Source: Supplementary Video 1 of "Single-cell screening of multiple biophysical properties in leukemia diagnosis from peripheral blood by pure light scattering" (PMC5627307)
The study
The authors pass single blood mononuclear cells, without labels, through a laser beam in a microfluidic channel. They record the light each one scatters and compare it with simulations to estimate properties such as size and refractive index.

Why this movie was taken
It is a calibration of the instrument with particles, not cells. A mixture of polystyrene latex spheres of nominal diameter 4, 6 and 8 µm (PSL 4, 6, 8) flows in a viscoelastic polymer solution meant to keep them in single file. There is one panel, from the camera sensor. It shows scattered laser light (632.8 nm, about 3–30° from the beam), not a direct image of the particles; position on the sensor corresponds to scattering angle. Brighter pixels mean more scattered light. A beam stopper blocks the direct beam, so the central area stays dark. No clock, scale bar or labels are visible in the frames examined, and the frame interval is not given. Identification rests on the file caption and order; the frames themselves cannot confirm it.

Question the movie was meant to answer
What light pattern does each passing particle produce, and how do patterns compare between particles?

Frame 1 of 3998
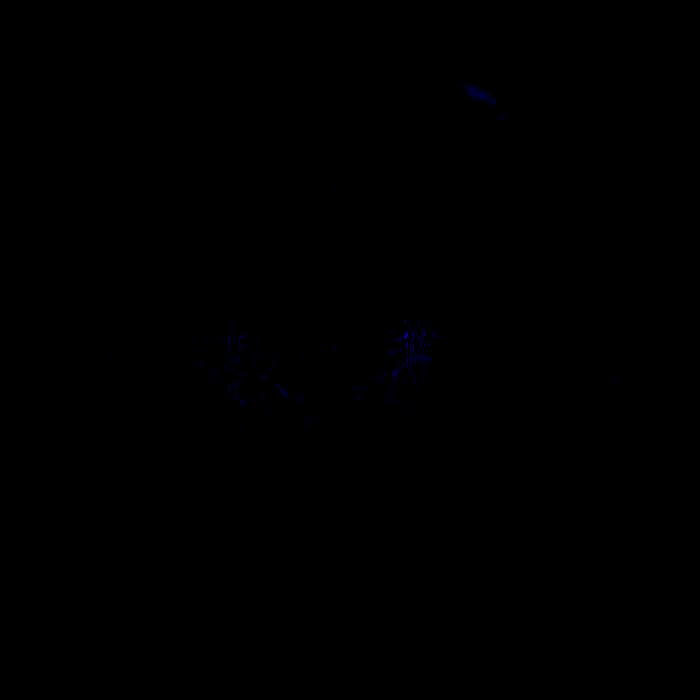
The system is a stand-in for blood cells: solid polystyrene spheres of nominal 4, 6 and 8 µm, carried one at a time through a laser beam. In flowing polymer solutions, uneven elastic stresses are known to push particles toward the channel's centreline, where shear is lowest, and larger spheres are generally driven there more strongly. This lets each particle cross the beam at about the same place, as the mononuclear cells must later.

A homogeneous sphere should scatter light into concentric rings set by its diameter and by its refractive index relative to the fluid. Larger spheres of the same material should give more closely spaced rings. Polystyrene (about 1.59) differs far more from water than cells usually do (about 1.36–1.40), and it lacks a nucleus and granules, so its pattern is a simple test of the optics and the simulations before cells are measured.

At this moment probably no sphere is in the beam, because no ring system surrounds the blocked centre. The weak, finely fringed patches near the centre and the isolated outer streak are probably stray light from the channel walls, optics or stopper edge. They provide a baseline, though one frame cannot show whether they are constant.

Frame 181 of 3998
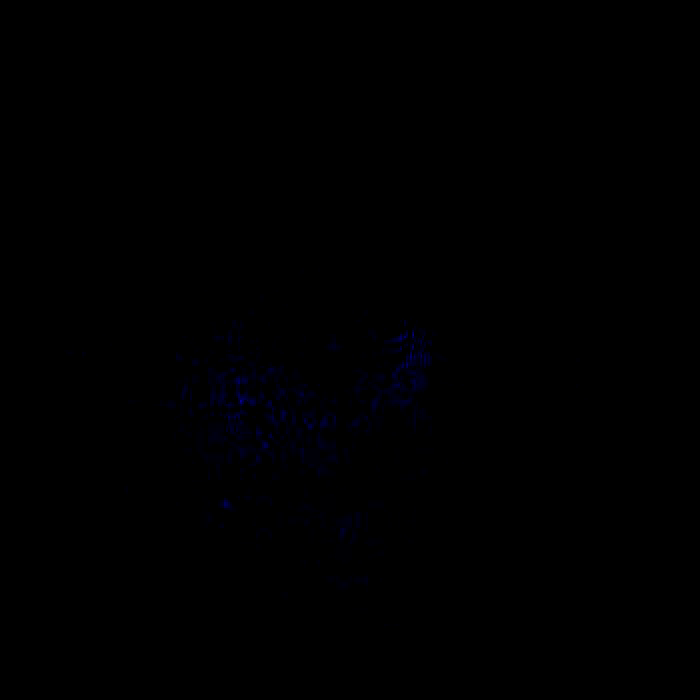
One sphere has crossed the laser and left again. At frame 31 its scattered light forms concentric rings around the blocked beam, while the sampled frames 30 before and after lack them, so the crossing lasted under 60 frames. Near-circular rings are what a homogeneous sphere should give. The intense inner ring is the forward-scattered light just outside the stopper, where diffraction around the particle dominates. The weaker outer rings arise as waves from different parts of the sphere alternately reinforce and cancel.

About three broad outer rings fit within the detected angles. If the outer limit is near 30°, their spacing suggests a diameter of roughly 4–5 µm, so probably the smallest sphere, but the angular scale is uncalibrated here.

The beam now appears empty again. The residual speckle varies between frames and the outer streak has gone, so the baseline is not constant; drifting stray light or imperfect background subtraction could explain this.

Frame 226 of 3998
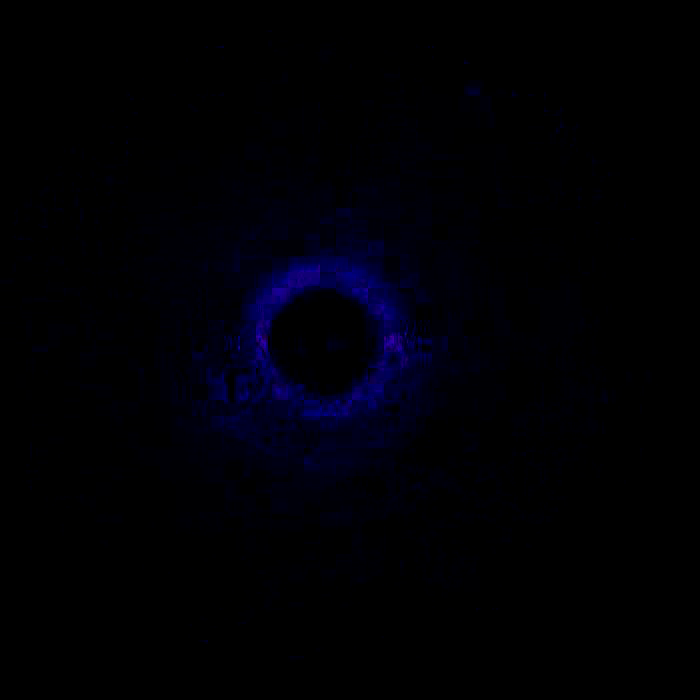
A second sphere has now passed through the laser, and it is probably larger than the first. The beam is still empty at frame 196. A faint halo forms around the stopper by 203, full rings stand out at 211 and are stronger at 219, and only a dim halo remains at 226. The sphere probably entered the beam's weak edge, crossed near its intense middle and is now leaving, although halo fading cannot be told from slight image persistence.

The rings brighten between 211 and 219 but keep about the same radii. This fits one sphere meeting more light: illumination scales the brightness, while diameter and refractive index set the spacing. The halo survives longest because forward scattering is strongest.

About five outer rings fit in the same angular range that held about three before. Since spacing shrinks roughly inversely with diameter, this suggests a 6 or 8 µm sphere. Without angular calibration, the two cannot be separated here.

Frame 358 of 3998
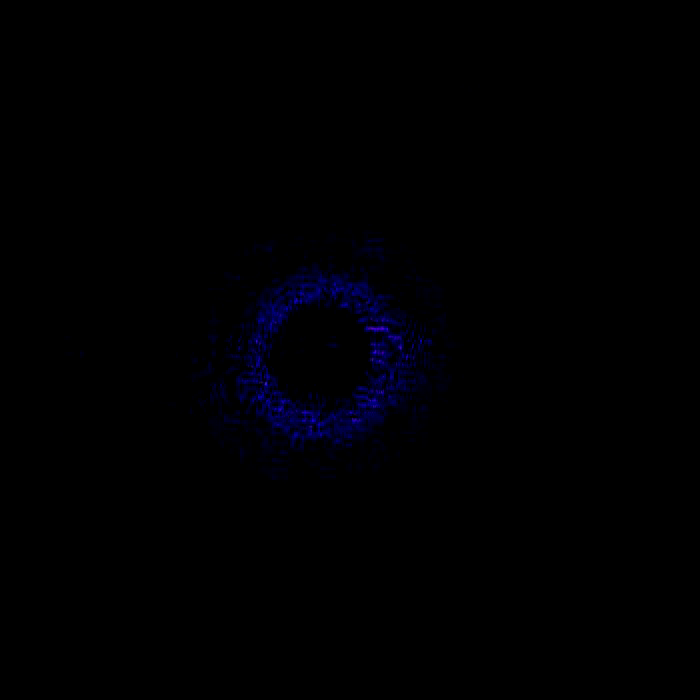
Two particles have crossed the laser since the second sphere left, and only one scatters like a bead. At 246–260, brightest near 253, an object sends nearly all its light into a lobed, lopsided patch close to the stopper. A polystyrene sphere with similar light near the stopper should still fill the wide angles with rings, and a clump of spheres should scatter widely too, so dim illumination alone does not explain this. Something irregular with a refractive index closer to the fluid is more likely, such as debris or a stray cell. Blood cells recorded in this study's other movie give similarly narrow, uneven patterns, but nothing here identifies the object.

A single sphere follows. A grainy ring appears at the stopper at about 314–316, three broad, smooth outer rings fill the collected angles at 323–326, and only a trace remains by 337. The wide spacing matches the first sphere, so this is probably another nominal 4 µm bead, clearly smaller than the five-ring sphere.

A dim grainy ring at 358 resembles the one at 316, just before that sphere brightened. It probably marks another particle entering the beam's weak edge, though no diameter can be read from it yet.

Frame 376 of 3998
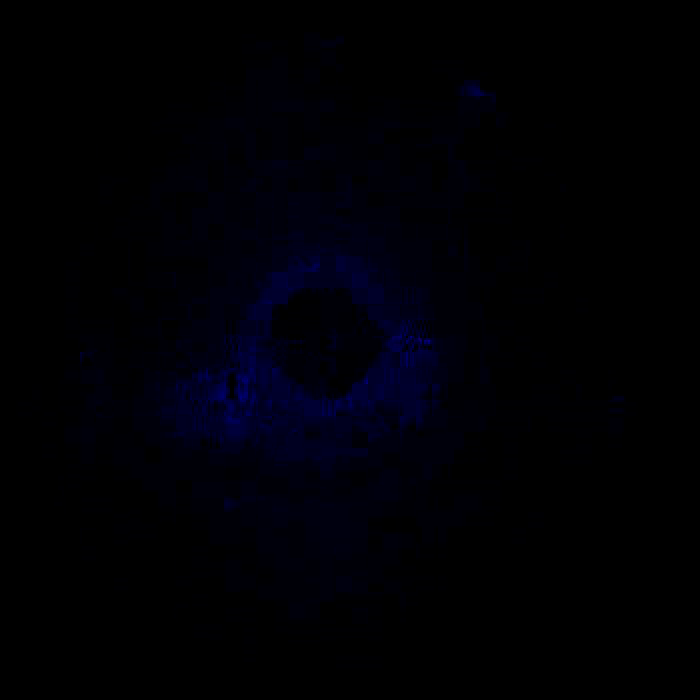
Another single sphere has crossed the laser, the fifth particle so far, and it appears to belong to the same size class as the five-ring sphere seen at 211–219. It scatters a full ring series at 364, weakens mainly in the outer rings by 370, and by 376 leaves only faint residual light. The outer rings dim while their radii barely change, so the sphere is probably moving into weaker light. The rings as a whole shift slightly in one direction as it crosses, as the earlier five-ring sphere's did. An ideal angular measurement would not depend on where the particle is, so the pattern probably retains some dependence on its position along the flow.

About five outer rings fit in the range, suggesting 6 or 8 µm; with the angular scale uncalibrated, the two cannot be told apart. The full series lasted under 18 frames, similar to the earlier five-ring sphere, as expected if both travelled near the centreline, though two crossings cannot show focusing.

The dim ring at 358 was probably this sphere entering the beam. The dark streaks persist in place from 364 to 370, so they probably come from the optics rather than the sphere.

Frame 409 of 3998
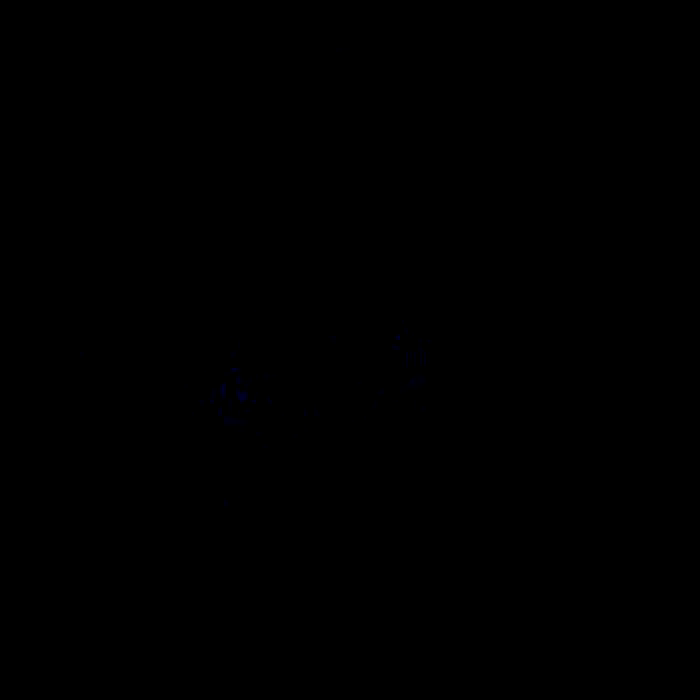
The sphere that crossed at 364–370 has now left the laser, and the beam is probably empty again. The smooth halo around the stopper at 376 is gone by 387, so it was probably the last forward-scattered light from that sphere, although slight image persistence could look the same. The sphere's whole passage, including the beam's weak edges, therefore lasted somewhat longer than its full ring series.

What remains is grainy light in two patches beside the stopper, plus the outer streak. Both stay in place as the halo disappears, which suggests stray light from fixed surfaces rather than a sphere. The patches brighten slightly at 393, with a broken arc near the stopper, but no outer rings form, so this does not establish another crossing.

By 409 the streak is gone and the patches are almost dark. The background thus keeps changing without a recognisable sphere, perhaps through drifting interference or imperfect subtraction.

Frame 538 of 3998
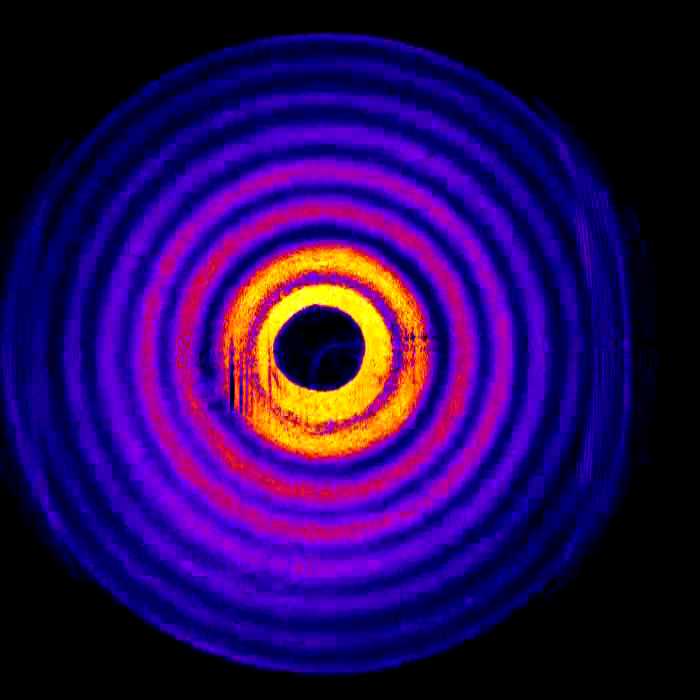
Two spheres of clearly different size have entered the laser in this interval. The first produces a bright grainy ring at the stopper at 477, then three broad outer rings at 484–491, and is gone by 498. It is probably nominal 4 µm, like those at 31 and 323.

The second is in the beam now and is probably the largest class, nominally 8 µm. The beam holds only stray light at 526, faint closely spaced rings appear at 530–533, and by 538 the light forms six or seven rings outside the innermost one; the last lies against the edge of the collected light. If that edge is near 30°, a spacing of roughly 3.5° gives about 8 µm in a water-like fluid. The five-ring spheres at 211–219 and 364 were then probably 6 µm.

The three patterns now fall into distinct groups, with ring spacings in a ratio of about 2.1 : 1.3 : 1. This is close to the inverse of 4 : 6 : 8, and it needs no angular calibration. The strong inner rings fit a larger sphere, which generally scatters more light forward, but brightness also depends on position in the beam, so spacing is the safer guide.

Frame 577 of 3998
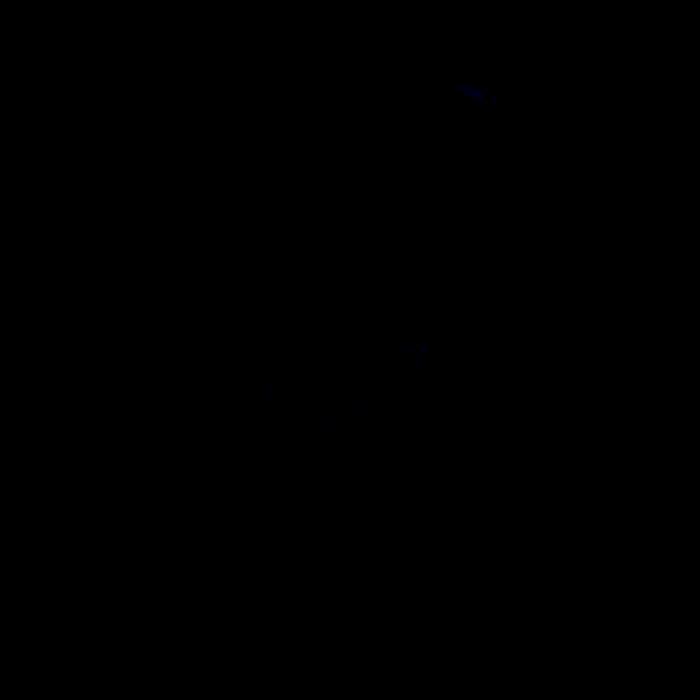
The sphere that was in the beam at 538, probably 8 µm, has moved out of the laser, leaving the beam probably empty. Its rings dim between 538 and 545 while keeping nearly the same number and spacing, again as expected for an unchanged sphere meeting less light. By 551 only a trace remains around the stopper, so most of the loss takes under 6 frames, although slight image persistence could account for that trace. With its first faint rings at 530, the full crossing took about 25 frames.

As the sphere leaves, its rings shift slightly together with the stopper's shadow and the outer limit, while the dark streaks stay put. The sensor is therefore probably not exactly at the plane where position depends only on angle, which agrees with the shifts seen as earlier spheres crossed. The fixed streaks probably arise at or near the sensor, or in background processing.

Grainy stray light at 571 has nearly vanished by 577, with no new rings.

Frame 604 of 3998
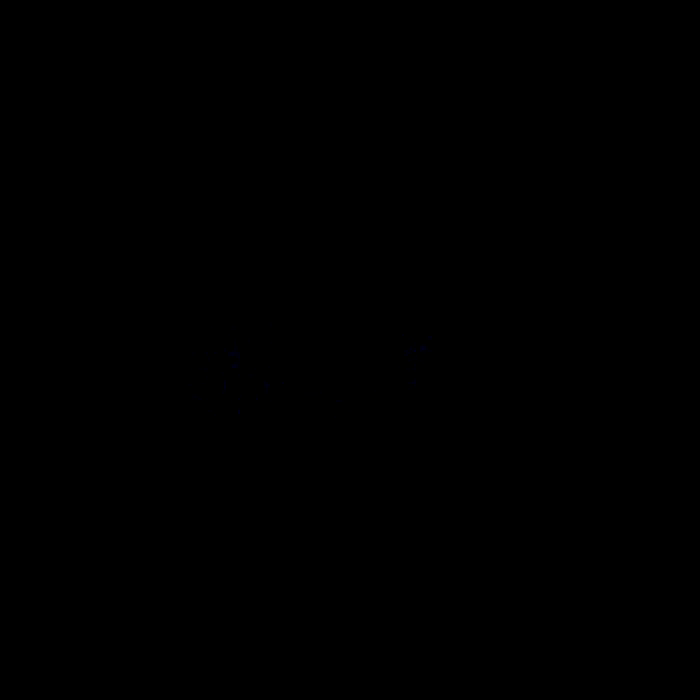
The beam probably stays empty, with no new particle following the probable 8 µm sphere. No set of rings forms at any sampled moment. Only grainy light beside the stopper returns at 581, weakens by 591, recovers slightly at 595 and almost vanishes by 604. A faint broken arc accompanies it at 581, without outer rings.

The patches reappear in the same places with a similar grain, so they probably come from fixed surfaces whose light is unevenly removed or fluctuates, rather than from a flowing particle. The outer streak fades separately, dropping out between 591 and 595, so the two sources need not share a cause.

The longest gap here is 10 frames, and the second sphere's light lasted about 20, so a missed crossing is unlikely, though a faster one remains possible. Such empty stretches matter because they let each pattern be read as one particle's. The seven crossings so far are unevenly spaced, from about 40 to 185 frames apart, as expected for particles arriving at random along the channel.

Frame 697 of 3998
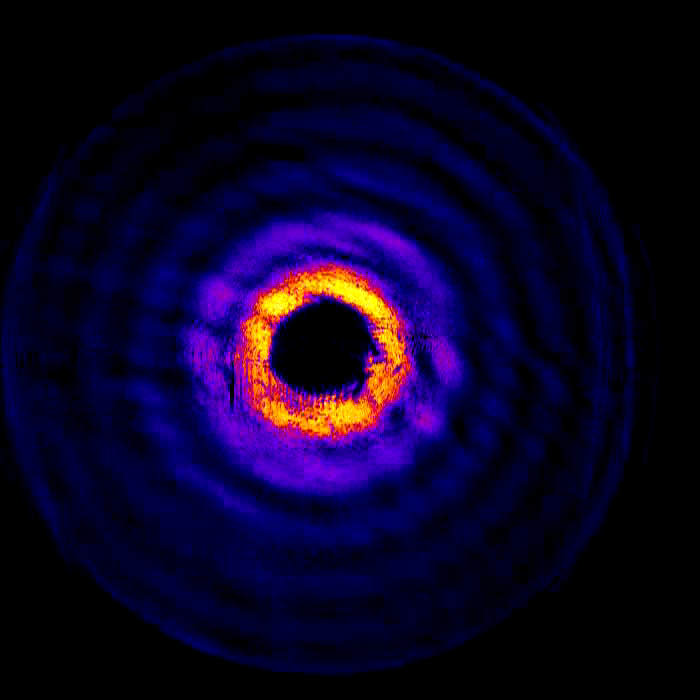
A single small sphere has crossed the laser, and a more complex scattering event has begun. The sphere forms three broad, smooth outer rings at 624–631, probably another nominal 4 µm bead. The dim ring at 635, without outer rings, is its last forward-scattered light or image persistence, and the beam is almost dark by 681.

The broken rings at 697 suggest that their light does not come from one isolated sphere. The first outer ring breaks into bright knots, and farther out the rings become beaded to either side of the stopper, while smoother arcs survive above and below it. A single homogeneous sphere should give unbroken rings. Two spheres together in the beam, touching or just close, would scatter coherently and superimpose interference fringes on their rings. A clump or an imperfect sphere could also do this. Interference with stray light is less likely, since that light was almost absent at 681 and single spheres stayed more regular.

About four or five outer rings can be followed where they are clearest, roughly like the probable 6 µm class, but overlap makes any diameter unreliable. The particle or particles arrived after 681.

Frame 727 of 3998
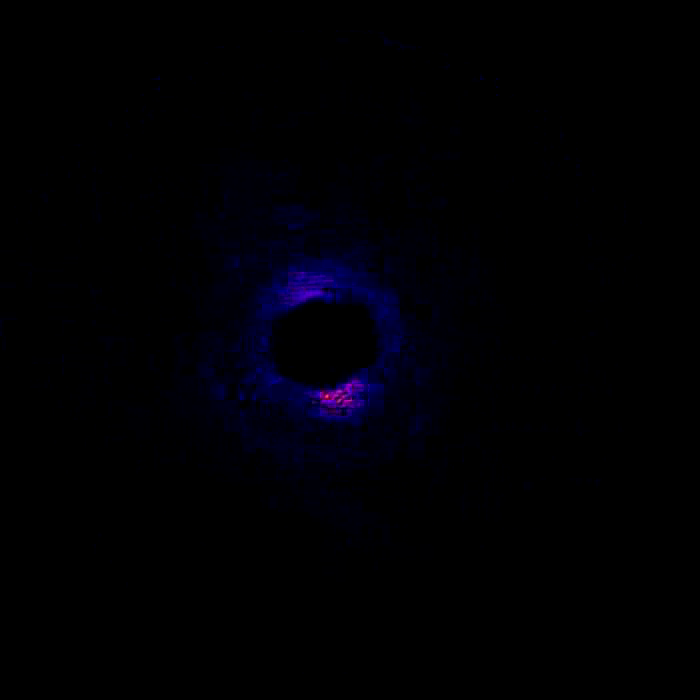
The beaded event has ended, and a single sphere has followed almost at once. The beaded pattern at 697 is brighter at 702, so the particles met stronger light, but by 707 only a faint halo remains. At 712 smooth, nearly unbroken rings appear, persist at 722 and are gone by 727. A single sphere probably caused these, although two similar ones could have passed between 712 and 722. A lapse in illumination at 707 is less likely, since the pattern returned changed.

The near-disappearance of the knots shows that most of the beading belonged to the earlier particles rather than the fixed optics. This favours a close pair, clump or imperfect sphere. The new sphere's roughly five outer rings suggest the probable 6 µm class, with similar spacing where the beaded rings were clear.

Particles can therefore arrive within about 10 frames of each other: focusing them into single file need not space them evenly along the channel. A diffuse halo remains at 727, brighter above and below the stopper, and could be residual scatter as well as stray light.

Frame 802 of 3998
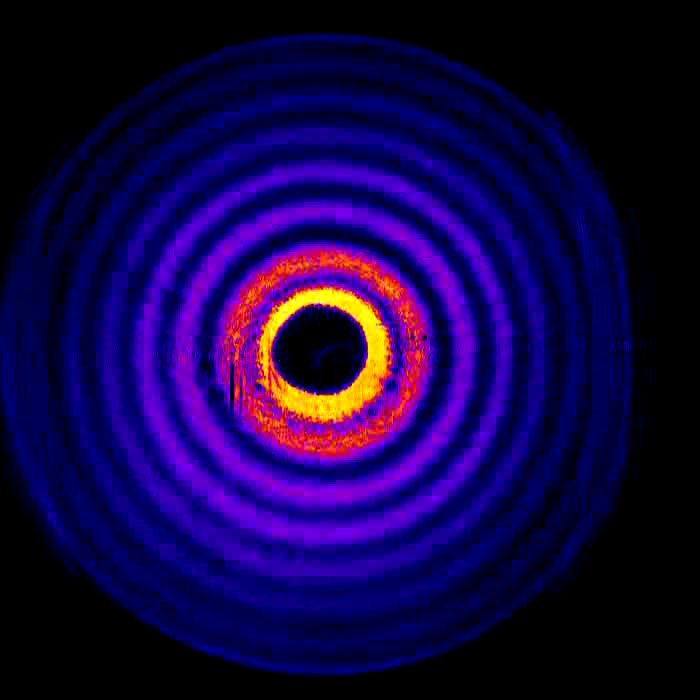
A single sphere, probably nominal 8 µm like the one at 538, is now in the laser, making this the eleventh recognised event. Its light forms six or seven rings outside the intense innermost one, the last again merging with the collection limit. If that limit is near 30°, the mean spacing of about 3.5° gives roughly 8 µm, though the angular scale remains uncalibrated. The ring radii agree closely with those at 538, which suggests that ring spacing can identify a size class, as a calibration needs.

The rings run almost unbroken around the stopper, so a homogeneous sphere explains them better than the close pair or clump suspected at 697.

By 739 the beam was almost dark, so the diffuse halo at 727 was not constant stray light and may have included the departing sphere's last forward-scattered light. At 743 weak light briefly gathers on opposite sides of the stopper, with a faint streak but no rings, so it does not establish a crossing. The new sphere enters between about 792, when a faint ring forms, and 799.

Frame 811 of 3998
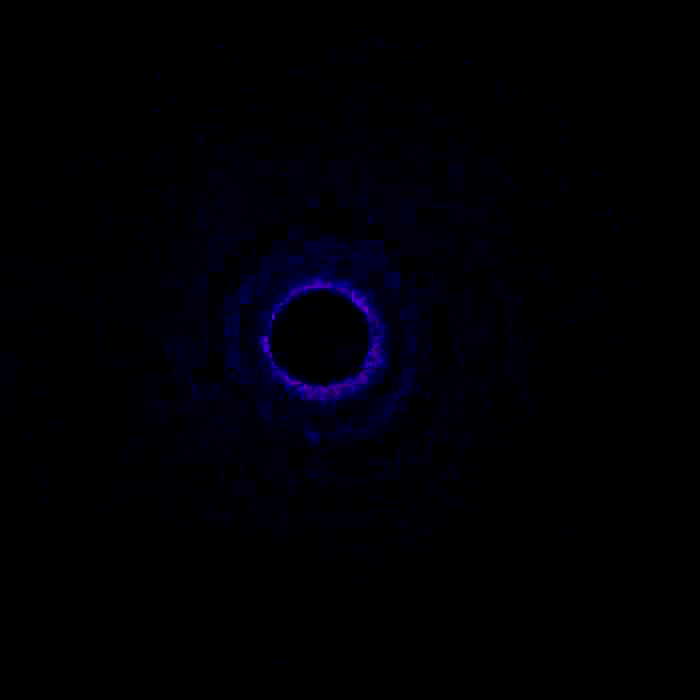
The same sphere, probably nominal 8 µm, moves through stronger laser light and then leaves the beam. From 802 to 803 every ring brightens, yet the radii barely change and six or seven rings still fit outside the innermost. Such a jump is better explained by a sphere moving up the beam's intensity profile than by a change in size. The two inner rings now look nearly uniform, probably because they exceed the display range, so their brightness cannot be compared with theory here. The outer rings remain usable.

By 811 the full series is gone, so the sphere left strong light within 8 frames, as quickly as the sphere at 538 did. The thin halo around the stopper may be its last forward-scattered light or image persistence.

The rings and the stopper's shadow shift together again while the dark streaks stay put, in the same direction as in earlier crossings. This supports a slight dependence on particle position along the flow. The shift within one movie frame is as large as over about seven frames elsewhere, so each camera exposure is probably shown for several movie frames, and crossing times are correspondingly coarse.

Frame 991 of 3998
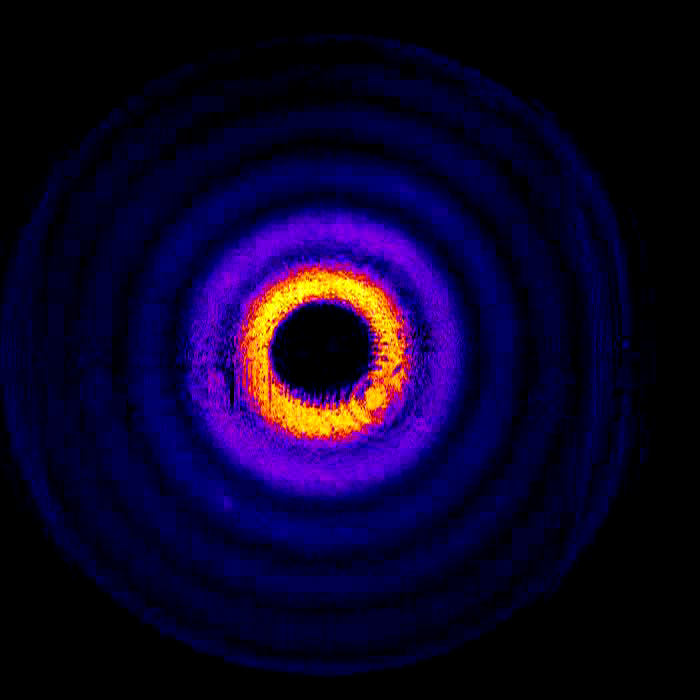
Four particles have reached the laser in this interval, and three scatter like single beads. The first, at 848–862, sends its light into bright lobes close to the stopper with little at wide angles, like the object at 253. It is probably an irregular or weakly refracting particle rather than a polystyrene sphere. A small sphere follows almost at once: at 862 stripes of the lobed pattern and of broad rings interleave in one recorded frame, so two exposures are mixed there, and by 869–871 only three smooth outer rings remain. It is probably nominal 4 µm.

After an almost empty beam at 901, a sphere at 953–961 and another now at 991 each show about five outer rings, pointing to the probable 6 µm class. The beam is nearly dark between them, with a faint halo at 967 and a dim ring at 981, so they are separate particles. The rings at 871 are about 1.6 times as widely spaced, close to the 6:4 diameter ratio, and this comparison needs little angular calibration.

The innermost ring is no wider at 871 despite the wider outer spacing. The stopper hides part of it, and its shape also depends on interference between diffracted and transmitted light, so it is a poor size gauge alone.

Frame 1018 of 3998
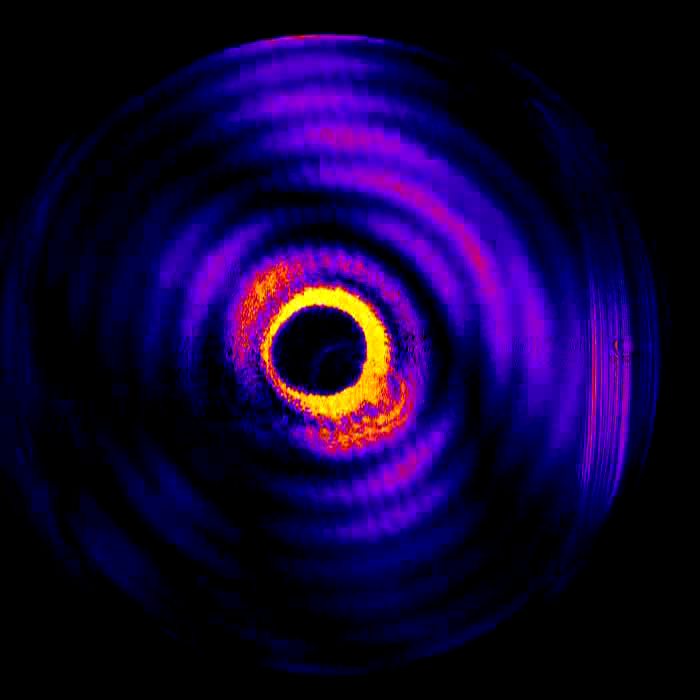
The sphere at 991, probably 6 µm class, passes through brighter laser light and leaves, then a more complex object replaces it. The sphere's rings strengthen from 991 to 995 at nearly constant radii and collapse to a trace by 1000. The rise and fall are those of one sphere crossing the beam's intensity profile.

The next event, the sixteenth recognised, appears between 1009 and 1013. Its rings break into broad, lopsided lobes crossed by fine, regular fringes, which one homogeneous sphere should not produce. Its light extends to the widest collected angles, unlike the narrow lobed patterns at 253 and 855, so strongly scattering beads are likely. Touching or close spheres could create the lobes, while the finer fringes suggest an additional, more distant scatterer. Two identical spheres side by side across the beam should give matching opposite sides, so the imbalance suggests unequal spheres or a pair tilted along the beam.

The lobes barely change by 1018, giving no sign of tumbling, although repeated frames could look the same. No diameter is reliable here.

